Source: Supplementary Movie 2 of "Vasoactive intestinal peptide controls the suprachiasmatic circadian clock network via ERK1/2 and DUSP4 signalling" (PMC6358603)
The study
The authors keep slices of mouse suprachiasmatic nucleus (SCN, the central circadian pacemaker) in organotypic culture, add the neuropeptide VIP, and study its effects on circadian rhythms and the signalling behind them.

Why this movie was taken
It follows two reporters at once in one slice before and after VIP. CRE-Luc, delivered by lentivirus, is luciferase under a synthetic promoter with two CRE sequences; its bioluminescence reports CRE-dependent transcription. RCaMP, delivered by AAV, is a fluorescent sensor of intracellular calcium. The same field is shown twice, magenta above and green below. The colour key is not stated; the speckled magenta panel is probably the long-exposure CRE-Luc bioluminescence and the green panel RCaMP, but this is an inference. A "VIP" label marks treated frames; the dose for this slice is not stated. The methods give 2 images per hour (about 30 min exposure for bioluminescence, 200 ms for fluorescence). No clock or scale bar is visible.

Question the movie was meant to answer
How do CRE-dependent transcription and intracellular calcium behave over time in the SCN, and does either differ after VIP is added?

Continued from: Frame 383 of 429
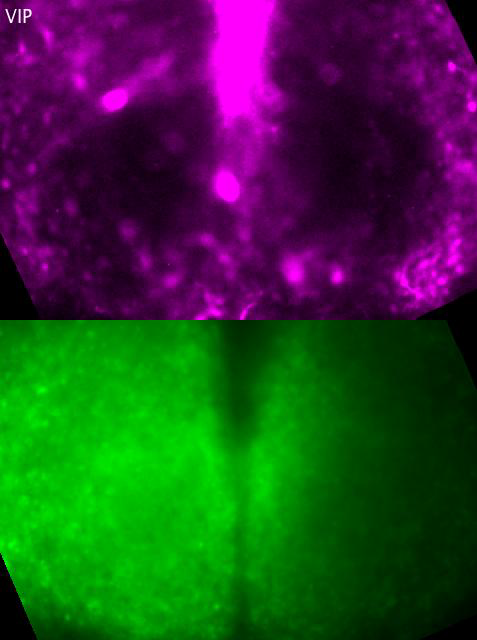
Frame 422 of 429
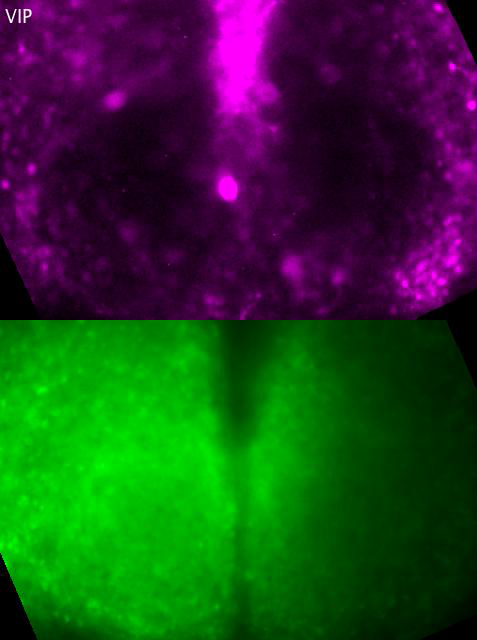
CRE-driven transcription loses much of what remains of its VIP-evoked elevation over these 19.5 h, while calcium passes through another, still smaller high. RCaMP beside the ventricle peaks near frame 394, and the slice as a whole near frame 400, about 25 h after its last high. The lateral part of the better-labelled nucleus peaks only near frame 412, as the medial strips are reaching their trough. Regions that once peaked within an hour of each other are now about 9 h apart, and the local swing is roughly a fifth of its size before VIP. Excess VIP is known to loosen synchrony among SCN cells (PMC8081951), and this separation fits that.

CRE-Luc fades gradually across most of the slice. The rounded dorsal cell drops below the display limit, the midline loses most of its solid saturation and the ventral cells beneath it nearly vanish, while the isolated midline cell still saturates.

The other nucleus's ventrolateral rim departs from this trend: it dims until about frame 403, then holds level to frame 422 without clearly brightening. Clock-timed drive could support such a plateau as VIP-evoked drive wanes, but persistent CRE activity or high reporter load would look the same.

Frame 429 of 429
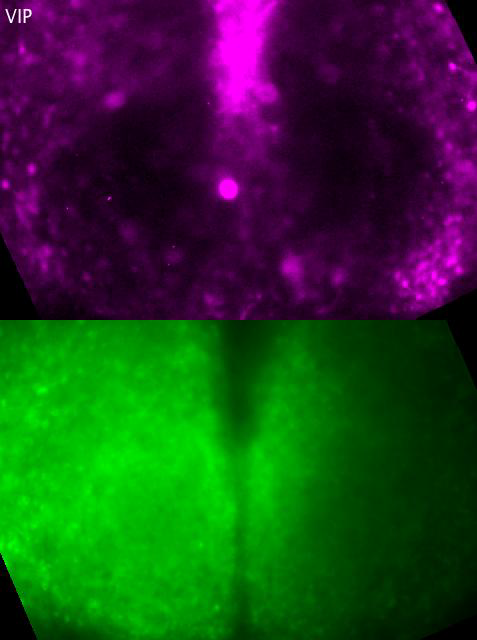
Over these last 3.5 h the whole-slice signals are nearly steady, but calcium regions move in opposite directions. RCaMP rises a few percent beside the ventricle and more in ventral tissue, while it falls by about 4% in the lateral part of the better-labelled nucleus. The flat average therefore hides rhythms that are out of phase rather than stopped. CRE-Luc falls only slightly: it weakens in the rounded dorsal cell, while the upper midline and ventrolateral rim hold, so differences in persistent CRE activity or reporter load remain about 5.5 days after VIP.

The one abrupt change is in the isolated midline cell. It has been shrinking slowly and is still oval at frame 428, then its bright area drops by about a fifth within half an hour and becomes rounder. That is quick for luciferase turnover alone; rounding under stress or early death is possible, as with the dorsal cell near frame 281, but one frame cannot settle it.

Overall, VIP raised CRE-driven transcription for days, whereas calcium kept cycling later, more slowly, at smaller amplitude and with its regions drifting apart. This fits cAMP–PKA–CREB signalling separating from sustained calcium, though cAMP was not measured and no vehicle control is shown.

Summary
In SCN neurons, a transcription–translation clock times firing, calcium and cAMP, which act through CREB on CRE sites. VIP acts on VPAC2 receptors, mainly raising cAMP. Assuming the speckled panel is CRE-Luc, both reporters cycled for more than three days before VIP with a period of about 23.3 h, and CRE-driven transcription followed calcium by several hours. The VIP label appears at frame 160 (about 80 h). CRE-Luc rose at once when it should have been falling, first along the ventricular lining and within the hour across the slice. The dim nuclear centres rose as much in proportion as the rims but saturated last, and almost everything exceeded the display limit by frame 179 (89 h). CRE-Luc then waned smoothly, taking about a day or more to halve; its average was back near its starting level by frame 429 (214 h), except at the midline. Calcium reached its next trough on schedule (frame 168), but its next high came nearly 3 h late. Its cycles then lasted about 24–26 h depending on region, its swing more than halved at once and fell to about a fifth, and regions that had peaked within 1 h of each other came to peak about 9 h apart.

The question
Largely answered for this slice. Before VIP, both signals are circadian, with calcium leading CRE activity (frames 1–159). After VIP they separate: CRE-driven transcription surges for days (frames 160–179, still strong at 224 and 319) with no detectable circadian rhythm across measurable tissue during its decline, while calcium shows no early rise (frames 160–170) and keeps cycling, delayed, slower, weaker and less synchronous (frames 202 onward). This fits a cAMP–PKA–CREB route, but cAMP is not measured. Excess VIP is known to delay SCN rhythms and loosen cellular synchrony (PMC8081951), and the paper's companion PER2::Luciferase movie also shows a damped rhythm after VIP. Saturation hides the size and peak of the CRE response, and half-hourly calcium samples could miss transients. One slice, no vehicle control, a focus shift just before the label and an inferred colour key limit the conclusion.

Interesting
First, the ventricular midline, the least rhythmic CRE-Luc region, responded first and stayed bright to the end. Ependymal cells or tanycytes may sense VIP. The response is clear, but cell identity is a guess; test with cell-type markers, VPAC2 staining and a VPAC2 blocker.

Second, isolated cells stayed bright while their surroundings dimmed (frame 319). One dorsal cell rounded up and vanished within about 2 h (frames 280–283), and a midline cell became compact at the end. They could retain CRE activity, carry more reporter or be dying. Persistence is moderately certain, its cause uncertain; test with a constitutive second luciferase, a viability dye and unsaturated imaging.

Third, after VIP the calcium rhythm broke into regional phases: ventral and medial tissue ran ahead, while lateral and dorsal tissue fell progressively behind. This drift helps explain the shallow average, but local swings shrank too. VIP may weaken coupling so that regions express different periods. The drift is clear here, though culture ageing could contribute; test with vehicle-treated slices and single-cell calcium phases. The rising RCaMP background had already begun before VIP, so accumulating sensor is its likeliest cause.

